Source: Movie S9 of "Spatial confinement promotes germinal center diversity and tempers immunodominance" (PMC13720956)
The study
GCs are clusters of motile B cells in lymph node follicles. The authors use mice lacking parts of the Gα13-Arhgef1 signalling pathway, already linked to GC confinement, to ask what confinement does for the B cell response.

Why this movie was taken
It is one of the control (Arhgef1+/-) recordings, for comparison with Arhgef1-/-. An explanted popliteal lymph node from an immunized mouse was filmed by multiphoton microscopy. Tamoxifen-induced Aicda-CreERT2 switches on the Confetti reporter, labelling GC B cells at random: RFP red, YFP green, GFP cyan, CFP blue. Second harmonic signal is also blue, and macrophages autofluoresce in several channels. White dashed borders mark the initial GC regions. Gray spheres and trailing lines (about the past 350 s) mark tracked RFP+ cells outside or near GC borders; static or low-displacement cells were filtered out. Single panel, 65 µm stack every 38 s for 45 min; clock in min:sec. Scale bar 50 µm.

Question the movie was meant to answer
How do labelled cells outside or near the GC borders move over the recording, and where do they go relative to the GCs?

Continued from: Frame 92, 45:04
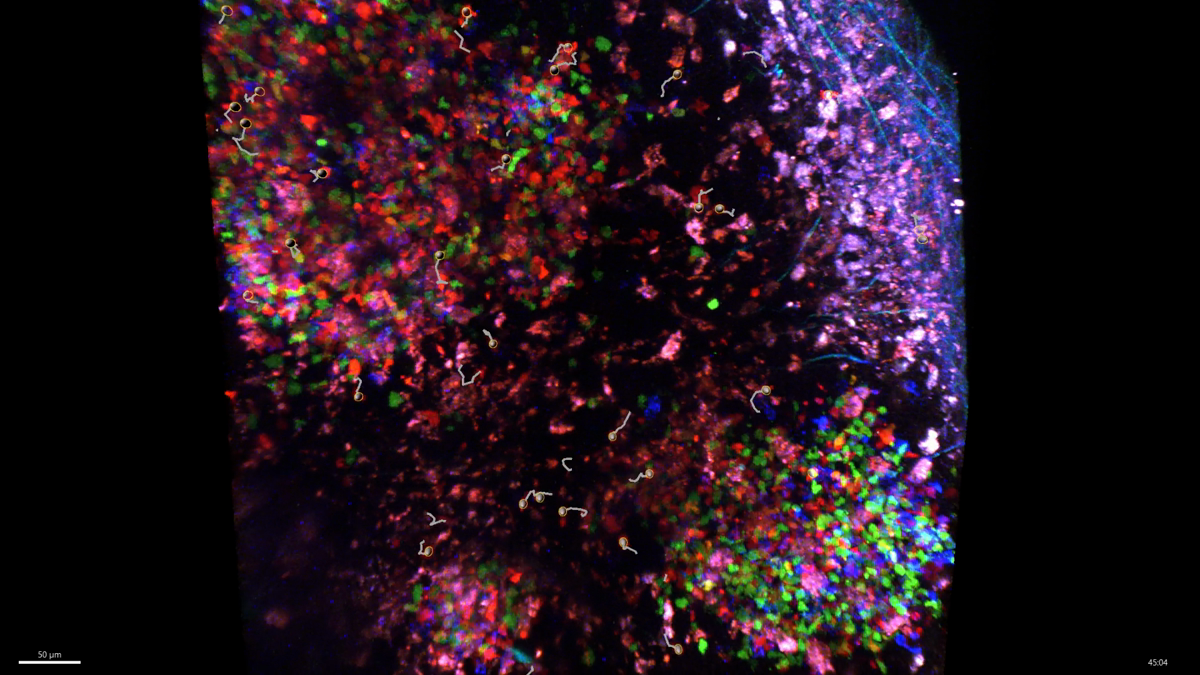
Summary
GCs are crowds of motile B cells, so each must confine its cells while they crawl. From other work, S1PR2 signalling through Gα13 and Arhgef1 opposes outward migration; this control keeps one functional Arhgef1 allele. At 0:00 three compact GCs, each with intermingled Confetti labels, are separated by tissue holding sparse labelled cells and probable macrophages.

By 4:27 tracked RFP+ cells outside are crawling in different directions while nearby macrophages barely shift. The movers typically cover roughly 3–8 µm/min with pauses and turns. By 13:58 one has travelled from about 35 µm outside the smallest GC toward the capsule-side GC, but it comes no closer than about 30 µm before its track is lost. By 20:57 a cell from the large GC's sparse rim has stepped about 10 µm beyond the drawn border, and around 20:57–28:34 another makes a long run past that GC. Between 28:34 and 36:11 a cell that had skirted the smallest GC crosses its drawn border from outside and its track ends about 11 µm inside. By 36:11 and 45:04 others skirt margins, reverse or stall. None of the crowds expands; the large GC's capsule-facing rim instead thins. Confinement thus coexists with continual movement outside, probably exploratory crawling under weak or conflicting guidance.

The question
The movie answers this partly. RFP+ cells outside or near the GCs wander without a shared destination: they approach, skirt or leave GC margins and roam the tissue between. The trails at 4:27, 20:57, 36:11 and 45:04 show these mixed directions. A few tracks cross a drawn border, inward at the smallest GC (best before 36:11) and outward at the large GC (before 20:57), but the borders are wider than the dense crowds. I saw no track from one GC to another, no proven entry into a dense crowd and no mass dispersal.

Final destinations remain open because tracks end, depth is unresolved over GC interiors, and 45 minutes is short. Filtering out slow cells exaggerates motility, and only RFP+ cells were tracked. The pathway's contribution cannot be judged from this movie alone; in Arhgef1-/- recordings of the same study some tracks are highlighted as crossing between GCs, whereas none is highlighted here.

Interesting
1. One YFP+ cell between the large GC and the capsule stays almost in place from 0:00 to 45:04 while RFP+ cells roam nearby. It could be a plasma cell precursor or an adherent, resting or dying cell. Its persistence is fairly certain, its identity unknown. A Blimp1 reporter, CD138 staining and a viability dye would help.

2. Some cells follow GC rims without visibly entering, notably at the capsule-side GC around 36:11, while one moves around the smallest GC before crossing its border. Marginal stroma or packed naive B cells could steer them. Confidence is moderate for the paths, low for the cause. Label follicular dendritic cells, other stroma and naive B cells, and follow tracks in 3D.

3. The large GC's capsule-facing rim loses visible labelled cells steadily, is clearly sparse by 20:57 and stays so. The signal fades generally, but this rim loses RFP+ and YFP+ cells more than the flank facing the other GCs, so bleaching alone is unlikely. No matching rise appears just outside, so outward spread is not evident; cells may have moved inward, or the imaged depth may have shifted. Confidence is moderate for the loss, low for the cause. Photoconvert edge cells and track them with a stable depth reference.

